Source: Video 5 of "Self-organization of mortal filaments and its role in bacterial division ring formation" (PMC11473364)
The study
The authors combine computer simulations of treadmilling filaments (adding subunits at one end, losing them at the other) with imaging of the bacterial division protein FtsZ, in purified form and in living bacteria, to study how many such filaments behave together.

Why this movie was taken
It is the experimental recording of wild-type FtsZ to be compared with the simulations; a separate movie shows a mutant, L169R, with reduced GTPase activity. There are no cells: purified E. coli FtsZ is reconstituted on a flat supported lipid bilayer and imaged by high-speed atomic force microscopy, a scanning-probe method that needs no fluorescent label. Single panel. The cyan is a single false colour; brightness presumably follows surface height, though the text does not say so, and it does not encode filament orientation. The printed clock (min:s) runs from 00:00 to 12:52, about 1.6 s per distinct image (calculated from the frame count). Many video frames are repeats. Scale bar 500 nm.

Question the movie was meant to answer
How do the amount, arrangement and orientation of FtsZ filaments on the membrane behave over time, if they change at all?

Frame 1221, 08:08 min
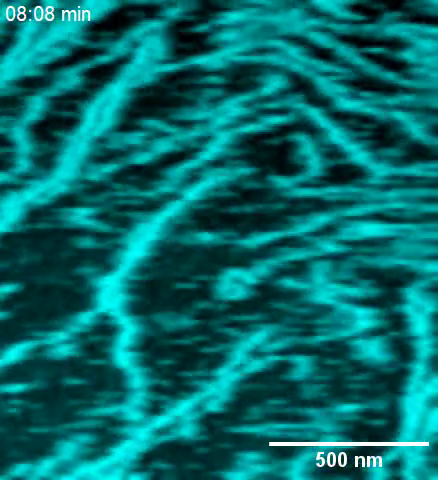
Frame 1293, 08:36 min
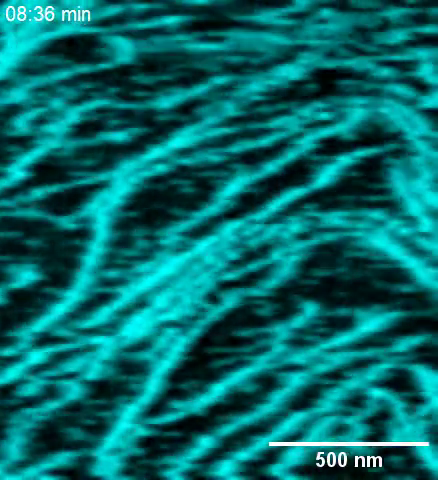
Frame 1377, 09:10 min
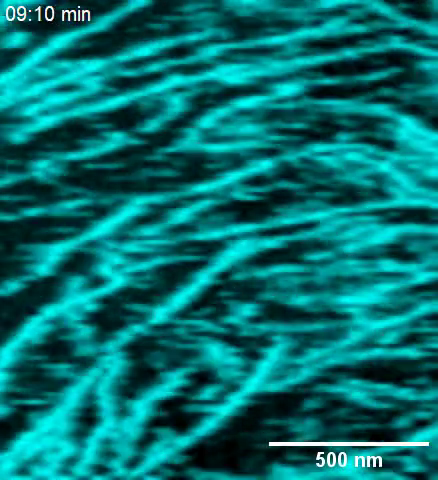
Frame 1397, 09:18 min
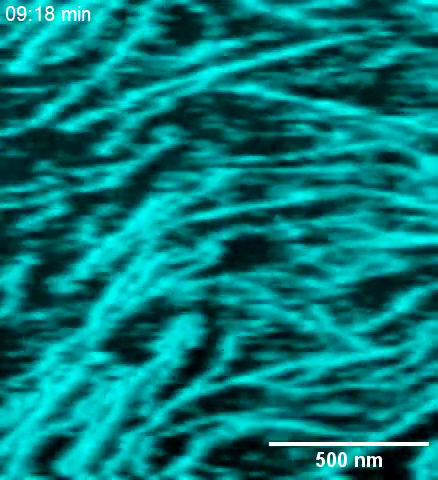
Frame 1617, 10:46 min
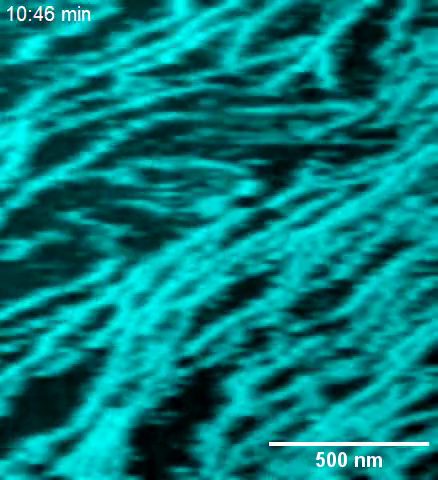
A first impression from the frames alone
Arches over differently directed filaments resemble half-integer orientation defects that disappear as the array aligns. Frames: at 06:59 and 07:21 an arch encloses steep bundles. At 08:49 an inverted V sits beneath nested arches, at 09:12 a Y-shaped junction lies in the lower middle, and at 09:55 a sharp arch stands at lower centre. By 10:17 that lower region is a parallel array. Inference: the bent caps look like +1/2 defects and the three-armed junction like a -1/2 defect, so order may grow by losing defects as well as by loss of single misaligned filaments. The notes describe the arches as curved streams, not as defects. The sampled views do not show that these are one moving defect.

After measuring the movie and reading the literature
One brief filament arch is probably a defect
Of five arch-like places named in this sheet of bacterial division filaments, one is probably a real half-turn flaw in alignment, lasting about 15 seconds at most; half-turn flaws in FtsZ sheets, and their merging and disappearance, were already published from the same kind of experiment.

FtsZ filaments grow at one end and shrink at the other, and on a membrane they crowd into an aligned sheet. The first reader saw arches and a Y-junction between 7 and 10 minutes and proposed half-integer defects, points around which filament direction turns by half a revolution, whose loss might make the sheet orderly.

The shapes are there, but four of the five named places fail. The nested arches at 08:36 and the Y-junction at 09:12 have no charge in five images each. The 09:55 arch has none, though it is near the edge. The 08:49 inverted V is a plus-minus pair in one image. The detector recovered all 24 planted defects, so these absences carry weight away from the edge.

One place probably qualifies. From 07:23 to 07:37 a +1/2 lies under the arch apex in ten consecutive images, against five at most in shuffled order. I picked those settings after looking, so I repeated the test: 7 of 12 settings find the run above chance and 5 do not. No -1/2 lasts in any. The core appears to move to the right edge and vanish there. Exit, local melting and annihilation remain open, because detection is intermittent and drift cannot be measured.

The broader trend is clearer. Charges fell from 3.9 to 0.2 per image between about 7 and 9 minutes while coverage changed little and order rose; contrast normalisation does not remove the fall. Yet most charges last one image, so this is a restless texture more than a set of trackable defects. Count and order are two readings of one field, and their correlation is no proof of cause.

Controls point the expected way, one movie each. Averaged over ten images, a +1/2 appears in 27 of 57 mutant windows and 2 of 48 wild-type windows. The arrested simulation keeps a -1/2; the ordering one loses its charges early. Whether turnover causes this in the experiment was not tested here.

The source paper already calls treadmilling a defect-healing mechanism, and the figures seen plot order and density without charges. PMC10709145 reports half-integer defects in wild-type FtsZ by the same microscopy, counts them, and says they merge and annihilate. What is left is one brief, apparently mobile defect before ordering, too little to call new.

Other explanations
1. Overlap, kinks or sampling noise mimic the charges. Probably right for most small-loop calls and for 08:49. As the full account including 07:23-07:37: about 30%, raised because 5 of 12 settings do not show the run.

The next three are alternatives for the fate of the one defect, if it is real.
2. Exit through the right edge, about 45%. The core moves to x about 392 of 438 and is lost. Perimeter charge is +1 or +2 in 48% of images in frames 1101-1201 (-1 in 8%), then 0 in 92%. With a 50 px inset the positive share is 32%. Detection is intermittent.
3. Local melting and rebuilding faster than the images, about 40%. Favoured by one-image lifetimes and low image-to-image correlation.
4. Pair annihilation, about 15%. A -1/2 is seen with the core at 07:28-07:31, but the two do not converge.

5. Drift or tip drag could shift or bend the pattern. Not excluded; it would not by itself create a charge.

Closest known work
PMC10709145 (opened at keyword passages; not its figures or videos). Same: wild-type E. coli FtsZ on supported bilayers by HS-AFM, density rising in time; 'half-integer topological defects that spontaneously formed', 1.0 +/- 0.4 per 10 um2 (n = 4); defects 'were able to merge and annihilate each other'. Different: it describes defects at the highest densities, with limited mobility and usually outlasting observation. Left as possibly new: one apparently mobile, roughly 15 s defect before ordering.

PMC11473364 (source, opened): defect healing by treadmilling, no charges.

PMC6917738 (opened): no match for 'defect' or 'nematic'.

PMC9894751 (title and abstract opening only): half-integer defects in a passive actin nematic.

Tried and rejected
- Gradient structure tensor with 30 px smoothing: missed visible cores.
- Smoothing of 15-20 px on small loops: 2.4-9.6 false charges per uniform synthetic field.
- First whole-movie run gave no output; redone at half resolution.
- Small-loop tracks as proof of persistence: only modestly above shuffled order.
- Ten-image averages to find stable wild-type defects: 2 of 48 windows.
- Drift by cross-correlation: no usable peak, though an artificial shift was recovered.
- Shuffle test in the mutant: uninformative for a stationary defect.
- Y-junction as -1/2 and nested arches as +1/2: zero charge.

